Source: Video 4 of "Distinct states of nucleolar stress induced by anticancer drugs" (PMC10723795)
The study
The authors treat cultured human cells with anticancer compounds and use imaging to examine the nucleolus, the nuclear compartment where ribosomal RNA is made. Nucleolar proteins are followed in fixed and live cells.

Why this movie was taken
It is a live recording of one hTERT-immortalised human RPE1 cell stably expressing eGFP-UBF, treated with 10 µM flavopiridol, an ATP-competitive inhibitor of many cyclin-dependent kinases (CDKs). UBF is a transcription factor that binds ribosomal DNA and marks the fibrillar center of the nucleolus. The frames have two panels of the same field: left, fluorescence in grey, which by its match to the right panel is eGFP-UBF; right, phase contrast with the fluorescence overlaid in green. Live imaging was on a spinning disk microscope with a 60x phase-contrast objective; Z-stacks were generally shown as maximum projections. The printed clock gives minutes after drug addition, from 0 to 183 min. Scale bar 10 µm.

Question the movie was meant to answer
Does the distribution or appearance of eGFP-UBF in the nucleus change after flavopiridol is added, and if so how and when?

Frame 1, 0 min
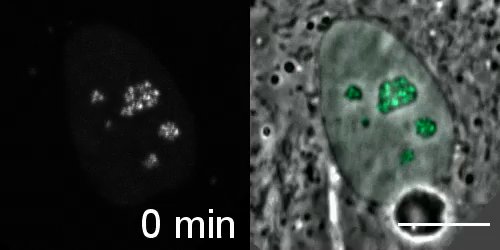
This interphase RPE1 nucleus is making ribosomes in several nucleoli, which form around ribosomal DNA repeats. UBF coats active repeats, keeps their chromatin open and helps RNA polymerase I load. From other work, UBF and polymerase I concentrate in fibrillar centers, transcription occurs at their border with the dense fibrillar component, and the new rRNA is processed outward into the granular component, where ribosomal subunits assemble. Continuous rRNA production helps hold these layers together.

At the start the nucleoli look intact and probably active. Four clear phase-dense bodies, plus one tiny one, contain eGFP-UBF, and the largest holds a dozen or more separate puncta spread through its interior, as expected for many fibrillar centers embedded in one nucleolus. The smaller nucleoli hold fewer puncta, probably because they carry fewer active repeats, though the projection can merge neighbouring spots. The brightest UBF is at nucleoli. The nucleoplasmic pool is faint, but it fills the whole nucleus and adds up to about half of the projected signal, so a small release from nucleoli could be hard to notice.

Flavopiridol will test whether this arrangement depends on CDK activity. It strongly inhibits CDK9, which supports RNA polymerase II elongation, and other CDKs; CDK activity has also been linked to rRNA synthesis and processing. UBF's position will report how the rDNA is organised, but not rRNA output directly.

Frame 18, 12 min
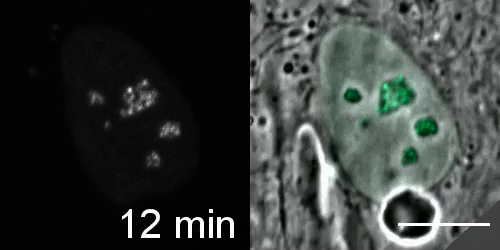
Over these first 12 minutes, the nucleoli keep their identity and UBF stays on the rDNA inside them, but the fibrillar centers already begin to loosen. All five UBF-containing bodies persist as phase-dense structures, and puncta still lie throughout the largest one. UBF above the nucleoplasmic level falls by about a tenth, and the nucleoplasmic pool rises by only 3 to 4%, so there is no mass release.

The change is small but steady. In the largest nucleolus the puncta become less bright and more unevenly spaced, with clearer gaps between them, while its outline becomes more angular. On the opposite side of the nucleus, UBF in the small nucleolus spreads from about 2.0 to 2.5 µm² within an unchanged phase-dense body. Whole-nucleus UBF signal drops only about 2%, so bleaching or focus explains little of the dimming; early spreading of the fibrillar centers is more likely, though ordinary rDNA movement may add to it.

Flavopiridol is known from other work to block CDK9 within minutes of entering cells, so kinase inhibition has probably begun. If so, UBF's arrangement responds gradually rather than collapsing as soon as CDK activity falls; existing rRNA and protein contacts may hold the nucleolus together for a while.

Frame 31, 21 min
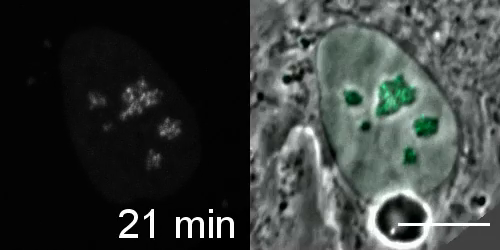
The nucleoli keep losing their compact internal order, while UBF stays on the rDNA. In the largest nucleolus the separate, bright UBF puncta give way step by step to dimmer, finer grains that partly link into short strands, and its phase-dense border becomes knobbly. The nucleoli near it on the same side of the nucleus also turn more angular. UBF above the nucleoplasmic level is now about 18% below its starting value, while whole-nucleus UBF has fallen only about 3%. Bleaching therefore cannot explain the dimming; UBF is spreading, and a little of it probably moves to the nucleoplasm, which is about 5% brighter than at the start.

Probably the fibrillar centers are opening as the granular material around them loses cohesion, perhaps because CDK inhibition disturbs rRNA processing. In other work, blocking polymerase I with actinomycin D gathers fibrillar centers into caps at the nucleolar edge (PMC5708645). Here UBF remains spread through the interior, so there is neither cap formation nor mass release yet.

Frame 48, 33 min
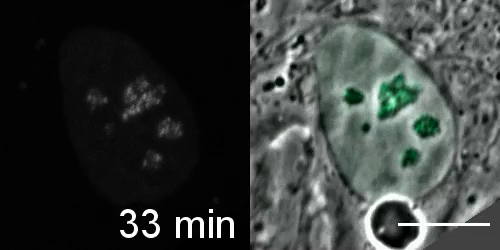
The nucleoli go on loosening slowly, with no abrupt step, and the rDNA carrying UBF remains inside them. In the largest nucleolus, UBF grains grow dimmer and less distinct from one another, and its phase-dense border pulls out into sharper lobes with shallow notches between them. The two nucleoli on the same side of the nucleus keep a grainy UBF texture. The nucleolus on the opposite side loosens too: its phase-dense body swells by about a quarter, to nearly 3 µm², and its UBF spreads to match. The tiny nucleolus keeps its phase-dense body but now shows only faint UBF.

The jagged outline suggests that the nucleolar material no longer rounds up as one cohesive droplet, and probably follows the rDNA threaded through it. Reduced rRNA processing or supply under CDK inhibition could cause this. UBF above the nucleoplasmic level is down by a little over a quarter, whereas whole-nucleus UBF is down only about 7%. The nucleoplasm brightens by about 6%, and over its large area that could account for up to half of what the nucleoli lose, with spreading and some focus loss for the rest. There are still no caps, and all five bodies survive, so the nucleoli are deforming but have not dispersed.

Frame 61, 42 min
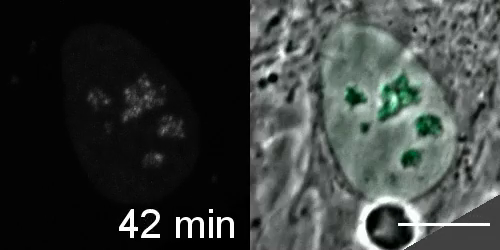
The loosening now plainly reshapes the nucleolus on the opposite side of the nucleus, whose UBF had already been spreading. Its phase-dense body changes gradually from a fairly smooth outline to an angular, notched shape, and its UBF resolves into a few separated grains, about a third of it now lying beyond the dense material. In the largest nucleolus, a pale gap within the phase-dense material becomes clearer while UBF grains persist around it, so the surrounding material seems to be thinning or pulling apart faster than UBF leaves the rDNA. Probably, with CDK activity inhibited, poorly processed rRNA no longer holds the granular material together, and the rDNA inside is freer to spread. A focus change could exaggerate the gap.

The process remains slow and uneven: the nucleolus nearest the lower end of the nucleus stays comparatively compact, and the tiny one still carries faint UBF. With no caps and no further rise in the nucleoplasm during this interval, the UBF grains appear to remain bound to rDNA as the nucleoli deform.

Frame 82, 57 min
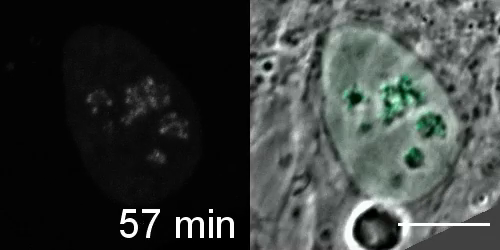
The rDNA is beginning to separate from the bulk nucleolar material, so the loosening is becoming partial disassembly. In the nucleolus on the opposite side of the nucleus, the phase-dense body gradually shrinks from about 2.9 to 2 µm² and becomes a compact core, while UBF grains spread into an open arc around it, most of them now beyond its edge. In the largest nucleolus, phase-dense material breaks into smaller clumps with pale gaps, and UBF persists as scattered grains and short strands. Its neighbour's UBF likewise opens into a curved, broken chain.

Probably rDNA chromatin is uncoiling as CDK inhibition weakens the rRNA and protein contacts that hold the layers together. In other work, the CDK inhibitor DRB unravels rDNA into "nucleolar necklaces" and leaves granular material as dense dark dots (PMC3901145); these short chains beside a dark core could be an early stage. The peripheral arc differs from compact polymerase I–block caps because its grains remain separate and spread out.

The lower nucleolus keeps a compact dense body, though its UBF lies toward one side, and the tiny body fades. The nucleoplasm is only about 8% brighter than at the start, so a modest share of UBF may have been released while the rest moves with rDNA.

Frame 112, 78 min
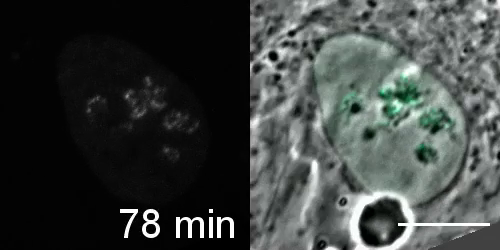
The rDNA is now parting from the nucleolar bulk in every main nucleolus, so disassembly is spreading steadily. In the nucleolus on the opposite side of the nucleus, the UBF arc moves off the phase-dense core, leaving a dark body of little over 1 µm² beside an open, beaded curve centred about 1 µm away. UBF in the largest nucleolus thins into branching strands and loops among broken phase-dense clumps, and its neighbour's chain extends toward the nuclear edge. The lower nucleolus, compact until about 66 minutes, now turns ragged.

Two processes probably run together: rDNA chromatin uncoils, while granular material, no longer tied to it by rRNA in production, rounds into separate remnants. The tiny body fits this, becoming darker and more compact with little or no detectable UBF, though focus may contribute. The beaded strands strengthen the necklace interpretation over polymerase I-type caps. Nucleolar UBF holds steady from 57 to 66 minutes; the beads and the nucleoplasm then dim together in a single step, which points to focus rather than loss of UBF from the rDNA.

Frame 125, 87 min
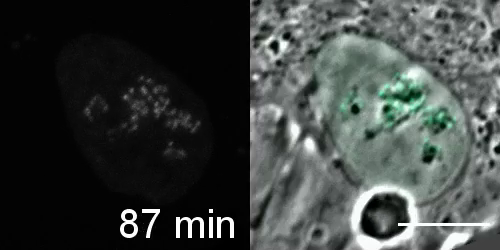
The uncoiling rDNA is resolving into strings of separate beads, a clearer necklace than before. In the largest nucleolus, the branching UBF strands give way, mostly from 84 minutes, to many small, discrete puncta. A faint beaded trail reaches toward the tiny phase-dense body, and the neighbour's chain now comes close to bridging the gap to the largest nucleolus. On the opposite side, the UBF arc lengthens into a nearly closed loop beside its compact core, while UBF in the lower nucleolus lies mainly along one side of its ragged dense remnant.

Each bead is probably a small group of UBF-coated rDNA repeats, strung along chromatin that the nucleolar material no longer gathers together. Beads and nucleoplasm brighten together after about 81 minutes, so a return of focus explains much of the new crispness. Part of the change is real: compared with 66 minutes, before the blur, more separate beads can be resolved over a slightly wider area. The diffuse pool is about 6% above its starting level and, summed over the nucleus, still exceeds the beads, so UBF is both on the chains and in the nucleoplasm.

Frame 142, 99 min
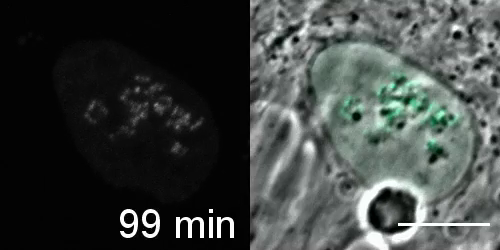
The rDNA necklace keeps opening, while the granular material that once enclosed it breaks into smaller remnants. In the largest nucleolus, the broad phase-dense mass beneath the UBF splits into small clumps, most clearly from 96 minutes, and the crowded beads sort into curved rows and small loops with empty gaps between them. Its neighbour's beads nearly join this network, so UBF alone no longer shows where one nucleolus ends. The loop on the opposite side changes little beside its compact core, suggesting that its separation is largely complete.

The lower nucleolus behaves differently: its UBF draws into a tight cluster at one end of a dense remnant that becomes branched. It probably carries few active repeats, so there is little chain to extend, although projection could merge beads. Beads also reach the tiny body, which looks paler by 99 minutes, through dispersal or focus. Nucleoplasmic UBF remains low, so UBF still appears to travel with rDNA.

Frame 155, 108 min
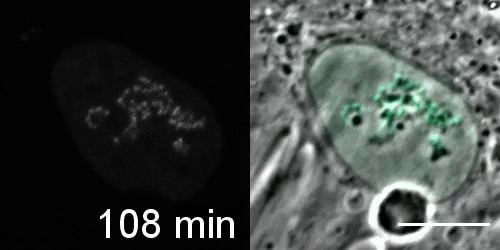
The rDNA necklace continues to unfold slowly, now mostly rearranging strands already freed from the nucleolar bulk. In the largest nucleolus, crowded UBF beads open into a longer, more continuous arching row, and a small closed loop on the side facing its neighbour loosens into that row by 108 minutes. The two bead networks now almost join, probably because extended rDNA chains from both occupy the same space, although projection could make separate chains appear to touch.

The loop on the opposite side keeps its beaded curve beside a compact core, and the lower nucleolus keeps its UBF cluster at one end of a branched, dense remnant. The persistence of both arrangements suggests that rDNA and granular material stay separated once they part, rather than remixing. The UBF-covered area, weighted by brightness, reaches about 29 µm², against 16 at the start, so the chains are now widely spread. The nucleoplasm is only about 8% above its starting level, so the bead signal mostly moves with the chains rather than dispersing. The tiny body's changing shape and density could reflect focus as much as dispersal.

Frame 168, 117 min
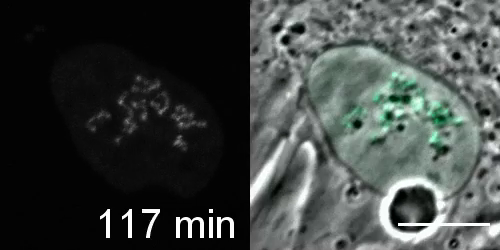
The freed rDNA keeps changing shape while its granular remnants take different paths. In the largest nucleolus, the long arching row breaks into separate curved segments, and by 117 minutes a small, distinct ring of UBF beads stands on the side facing its neighbour. A gap now separates that ring from the neighbour's beads, so the two networks' near contact at 108 minutes was probably transient or a projection overlap, and the loop I described as loosening had not opened for good. Such refolding suggests flexible chromatin, no longer confined by nucleolar material, rather than steady one-way stretching.

Dense clumps beneath these beads come together from about 111 minutes into two touching, dark lobes, as coalescing droplets would, though focus could darken them. On the opposite side, the beaded loop opens into a flatter, uneven arc beside its unchanged compact core. The lower nucleolus's dense remnant instead thins late in the interval, and its UBF cluster lengthens into a short, irregular strand, so some uncoiling probably reaches even this compact rDNA. The nucleoplasmic pool is only about a tenth above its starting level, again favouring UBF that travels with rDNA over mass release.

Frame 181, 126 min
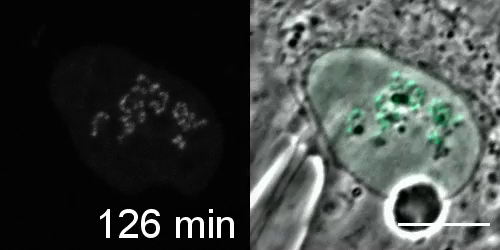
The rDNA necklace has reached a slower phase in which it mostly flexes, while the granular remnants left behind round up. In the largest nucleolus the UBF beads stand out as more separate dots along curved rows, and the small ring facing the neighbour becomes less regular, with its outline partly open by 126 minutes. Dark clumps at its center draw together into one smooth, oval body with beads around it. Probably this is leftover nucleolar protein and RNA coalescing like a droplet once rDNA no longer threads through it, although focus could merge neighbouring clumps.

On the opposite side, the arc narrows into a hooked chain beside its round core, and the tiny body becomes a compact oval with little UBF on it. The lower nucleolus's UBF is again a tight cluster of a few beads, so the lengthening I read as uncoiling at 117 minutes was probably transient. Nucleoplasmic UBF stays low, so the beads still appear rDNA-bound.

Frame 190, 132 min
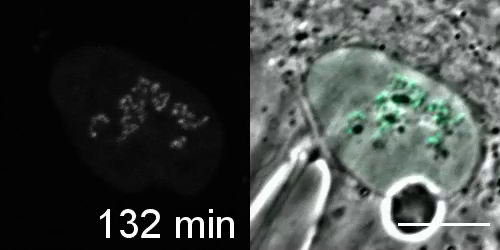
The rDNA necklace stays in its slow, flexing phase, with no new step in disassembly. On the opposite side of the nucleus, the beaded chain curls from a narrow hook into a wider arch over its round core, while the core itself barely changes. In the largest nucleolus, UBF rows bunch closer together, and the small ring facing the neighbour looks like a narrow closed loop again, so its partial opening at 126 minutes was probably only flexing or a change of viewing angle. Chains that change shape beside stable cores fit flexible chromatin no longer embedded in granular material.

The largest nucleolus keeps its smooth dark oval, now slightly longer, with a second compact clump nearby. The neighbour's central dense material grows paler by 132 minutes while its UBF beads persist, suggesting further loss of granular material from around the rDNA, although focus could contribute. Nucleoplasmic UBF still shows no clear rise.

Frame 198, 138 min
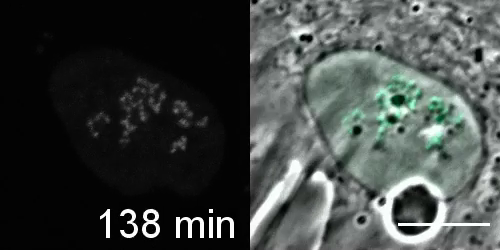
The rDNA necklace keeps flexing, while the granular remnants continue to round up. In the largest nucleolus, the dark body contracts from an elongated oval to a nearly round one by 138 minutes, and the clump next to it also looks rounder. Both changes fit leftover nucleolar material relaxing like a droplet, although a tumbling oval or a focus shift could look similar.

The rDNA shows no matching compaction. The UBF loop facing the neighbour blends back into the adjacent rows, and the neighbour's chain shows a gap that sets off a small group of beads near the nuclear edge. Thin chromatin with little UBF probably still links them. On the opposite side, the arch becomes a looser, dimmer ring of beads beside its unchanged core. The lower nucleolus's UBF cluster stretches into a short strand again, but it has done this before and recoiled. Its dense remnant looks smaller, though a phase-bright patch beside it makes real loss uncertain. Nucleoplasmic UBF stays low.

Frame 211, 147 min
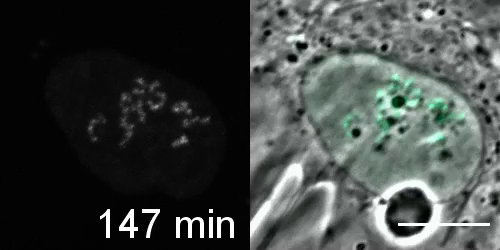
The system stays in its late state: the rDNA necklaces flex while the remnants they left behind hold their places. On the opposite side of the nucleus, the loose UBF ring opens into a C-shaped arc beside its unchanged round core. In the largest nucleolus, crowded beads sort into clearer curves, with a rounded hook now facing the neighbour. The neighbour's outlying beads rejoin it as a short row reaching toward the nuclear edge, which supports the earlier guess that thin, UBF-poor chromatin still linked them. The lower nucleolus's UBF strand recoils into a compact wedge, again showing reversible folding rather than progressive uncoiling. Taken together the chains no longer expand: the brightness-weighted UBF area is near 24 µm², below its peak of about 29 at 108 minutes.

The main dark body stays fairly round, as expected for a relaxed droplet, but the clump next to it turns irregular again, so its rounding at 138 minutes was not lasting. The lower dense remnant is also plainer now, so its apparent shrinkage was probably focus or the bright patch. The nucleoplasmic level does not rise and nucleolar UBF is constant, so after more than two hours the beads still appear rDNA-bound.

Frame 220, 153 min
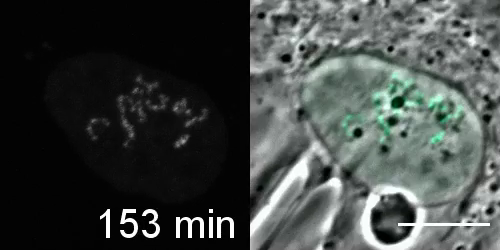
The granular remnants keep rounding up and separating, while the rDNA necklaces beside them go on flexing. The tiny nucleolus's dense body, irregular with a thin dark extension toward the largest nucleolus, loses much of that extension by 150 minutes and becomes small and nearly round by 153. A tailed remnant nearby also turns into a compact dot, and the clump next to the main body looks smoother again. Several remnants changing together fits leftover nucleolar material relaxing like droplets once its links to rDNA are cut, though focus may sharpen the effect.

The rDNA does the opposite. In the largest nucleolus, UBF beads line up into a longer, more continuous strand down one side, which ends beside the tiny body; the trail that reached toward that body earlier may therefore still include rDNA from both nucleoli. The rounded hook flattens into an open curve, and the opposite arc broadens over its unchanged core. The lower nucleolus's wedge narrows into a short row of beads, probably more reversible folding. Nucleoplasmic UBF remains low, so these beads still appear rDNA-bound.

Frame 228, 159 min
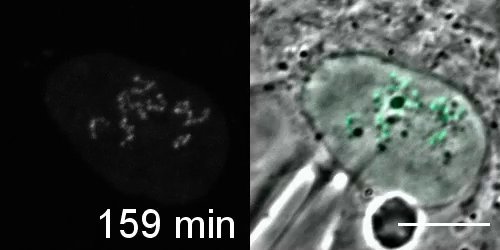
The rDNA necklaces keep refolding without further disassembly. In the largest nucleolus, the long UBF strand down one side sorts into an upper group and a short zigzag of beads below it, joined by 159 minutes through a dimmer stretch. UBF there is still about three times brighter than the nucleoplasm, so the two parts remain linked by thin, UBF-poor chromatin rather than broken apart. On the opposite side, the broad arc draws in to a narrow hook beside its core by 159 minutes, while the lower nucleolus keeps a short row of beads.

The granular remnants stay apart from most UBF, but they do not simply become rounder. The clump next to the main dark body flattens and turns irregular again, so the smoothing I read as droplet relaxation at 153 minutes was at least partly transient or focus. The neighbour's dense center looks more broken up while its beads persist, consistent with granular material still dispersing around intact rDNA. Nucleoplasmic UBF remains low.

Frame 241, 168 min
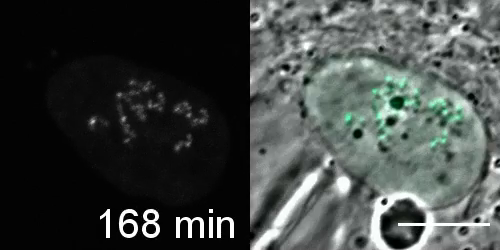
The rDNA necklaces are still refolding, and one chain now contracts while the others stay open. On the opposite side of the nucleus, the UBF hook becomes irregular by 162 minutes, then gathers into a bright cluster with a few faint beads trailing beside it, leaving a clearer gap from its unchanged round core. Probably the flexible chain has folded on itself, or its beads overlap in the projection. It does not look like a polymerase I-type cap, because the cluster is centred more than 1.5 µm from the remnant rather than pressed onto it.

In the largest nucleolus, the dim stretch in the side strand shifts toward its upper end at 162 minutes and fills in by 168 to give one long beaded strand, supporting a persistent link through thin, UBF-poor chromatin. The lower nucleolus's short row opens into a bent chain of separate beads. The clump next to the main dark body rounds up again, so its shape still fluctuates or shifts with focus. Nucleoplasmic UBF remains low, consistent with the beads staying on rDNA.

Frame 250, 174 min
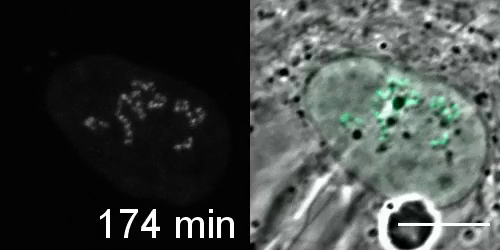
The rDNA necklaces remain in flexing motion, and the one chain that had contracted has partly opened again. On the opposite side of the nucleus, the bright UBF cluster loosens by 171 minutes into a short slanting row, then by 174 into a dimmer, broader group of beads with a few trailing beside it. The tight bunching at 168 minutes was therefore a passing fold or an overlap in the projection, but the chain stays more compact than the broad arc of 153 minutes. Its round core hardly changes, again showing that the chain moves independently of the remnant.

In the largest nucleolus, the long side strand stays continuous but bends, with its upper end drawing closer to the neighbouring rows. The lower nucleolus's chain bunches at 171 minutes and re-extends into a bent row by 174. The main granular remnants keep their places and show no sign of remixing with the rDNA. Nucleoplasmic UBF remains low, so even late in treatment the beaded UBF probably stays bound to these mobile chains.

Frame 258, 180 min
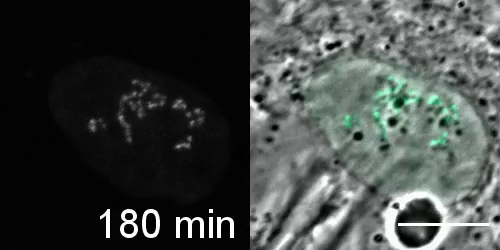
The rDNA necklaces remain separate from the granular remnants as the recording nears its end, with no sign that the nucleoli are rebuilding, but the chains have slowly drawn in. The brightness-weighted UBF area is now near 22 µm², about a quarter below its peak at 108 minutes, while total bead signal is unchanged and the beads are brighter. Probably the chains are folding more tightly or beads are merging, though viewing angle may contribute. On the opposite side of the nucleus, the UBF beads turn from a broad, slanting group into a short upright row by 177 minutes, then draw closer together, with fainter beads still alongside. Their round core keeps its shape and place. In the largest nucleolus, the long side strand straightens into a smoother curve that runs into the upper rows, while one part of the neighbour's chain bunches into a tighter cluster. The lower nucleolus's bent row barely changes.

The main dark remnants persist, and the clump next to the largest one is round again. The lower dense remnant looks paler, but the phase focus also shifts, so further dispersal is uncertain.

With CDKs presumably still inhibited, rRNA production and processing probably cannot pull these parts back together. The nucleoplasm is only about 4% above its starting level, so most of the UBF that was in nucleoli moved with the chains, and only a minor share was released.

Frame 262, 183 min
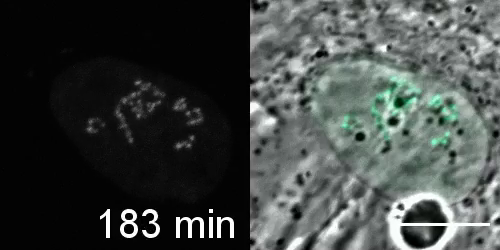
The rDNA necklaces end the recording still flexing and somewhat more compact than at their widest, with no rebuilding of nucleoli. On the opposite side of the nucleus, the gathered UBF beads spread into a small ring beside an unchanged round core, so their bunching at 180 minutes has partly relaxed, although the chain stays smaller than before 156 minutes. In the largest nucleolus, the long side strand persists while the upper rows crowd into a tighter mesh. The neighbour's beads curve into a loop, and the lower nucleolus keeps its short row.

Over three hours, UBF passed from nucleolar puncta that spread and dimmed from the first minutes, through separation from granular material at about 57 to 78 minutes, to beaded chains that were clear from 84 to 87 minutes, widest near 108 and slowly drawn in afterwards. UBF above the nucleoplasmic level ends about a fifth below its start, the diffuse pool about as much higher in total, and the whole nucleus has lost almost nothing. A modest release therefore probably accompanied a larger movement with uncoiled rDNA. Probably CDK inhibition disturbs rRNA production or processing, removing the RNA and protein contacts that hold the layers together. UBF alone cannot show whether polymerase I still transcribes, and without drug washout in this recording reversibility remains untested.

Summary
Nucleoli form around active ribosomal DNA: UBF holds the repeats open for RNA polymerase I, and new rRNA is processed outward through surrounding layers. At 0 min this nucleus has four clear nucleoli and a tiny one, with UBF puncta packed inside phase-dense material. After flavopiridol the puncta dim and spread gradually from the first minutes, and nucleolar borders turn angular by about 21. Between 57 and 78 minutes UBF and phase-dense material part, at different times in different nucleoli. From about 84 to 87 minutes UBF lies in clear beaded strands, arcs and loops. They are widest near 108 minutes, then keep refolding and slowly draw in until 183, while the dense material breaks into smaller remnants, several of them round.

Probably CDK inhibition disrupts rRNA processing or supply, so the contacts joining the layers fail and rDNA chromatin uncoils. In other work, blocking CDK9 depletes polymerase II-made snoRNAs and causes processing defects and nucleolar disintegration (PMC8293466), and the inhibitor DRB gives similar necklaces beside dark granular remnants (PMC3901145). The movie shows UBF and phase density only; it does not measure rRNA synthesis, processing or kinase activity.

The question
Yes, eGFP-UBF changes clearly. Clustered puncta inside compact nucleoli (0 min) become arcs and broken chains partly outside the dense material (57 min), then extended bead necklaces (117, 153 and 183 min). The change is gradual, with no recovery of nucleoli. UBF forms no lasting compact caps. In contrast, in another cell of this study the polymerase I inhibitor CX-5461 gathered UBF into bright caps within about 45 minutes and lowered its nucleoplasmic pool. Here the nucleoplasm brightens only 4 to 12%, whereas NPM1's nucleoplasmic level nearly doubled under flavopiridol in another cell. About a fifth of nucleolar UBF signal probably moves to the nucleoplasm by the end; most stays on the chains.

The movie answers how and when clearly for this one cell. Whole-nucleus UBF is almost unchanged from start to end, so bleaching is not the explanation, but focus blurs 69 to 81 minutes. It answers cause only partly: no untreated control is shown and rDNA is not labelled.

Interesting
1. Dense remnants with little UBF round up beside the necklaces. In the largest nucleolus two dark lobes touch at about 111 minutes, become one oval by 126 and are nearly round by 138, as fusing droplets would. Confidence is moderate, because focus also shifts. In other cells of the study, NPM1 and nucleolin form round globules under flavopiridol, which fits granular material. Co-imaging NPM1 with UBF, with photobleaching, would test this.

2. The chains refold repeatedly, yet the UBF-covered area also trends: brightness-weighted, it grows from about 16 to 29 µm² by 108 minutes, then falls to about 22. The cluster at 168 minutes loosened only partly by 174. Confidence is high for shape change, lower for the late tightening, because of projection. Faster 3D imaging with labelled rDNA, with and without ATP depletion, could show whether it is folding or bead merging, and whether motion is active.

3. Nucleoli disassemble out of step; the lower one kept a compact dense body until about 66 minutes and extended least. Fewer active repeats might explain this, but confidence is low in one cell. Many cells could be timed, then fixed for rDNA FISH and nascent-rRNA labelling.

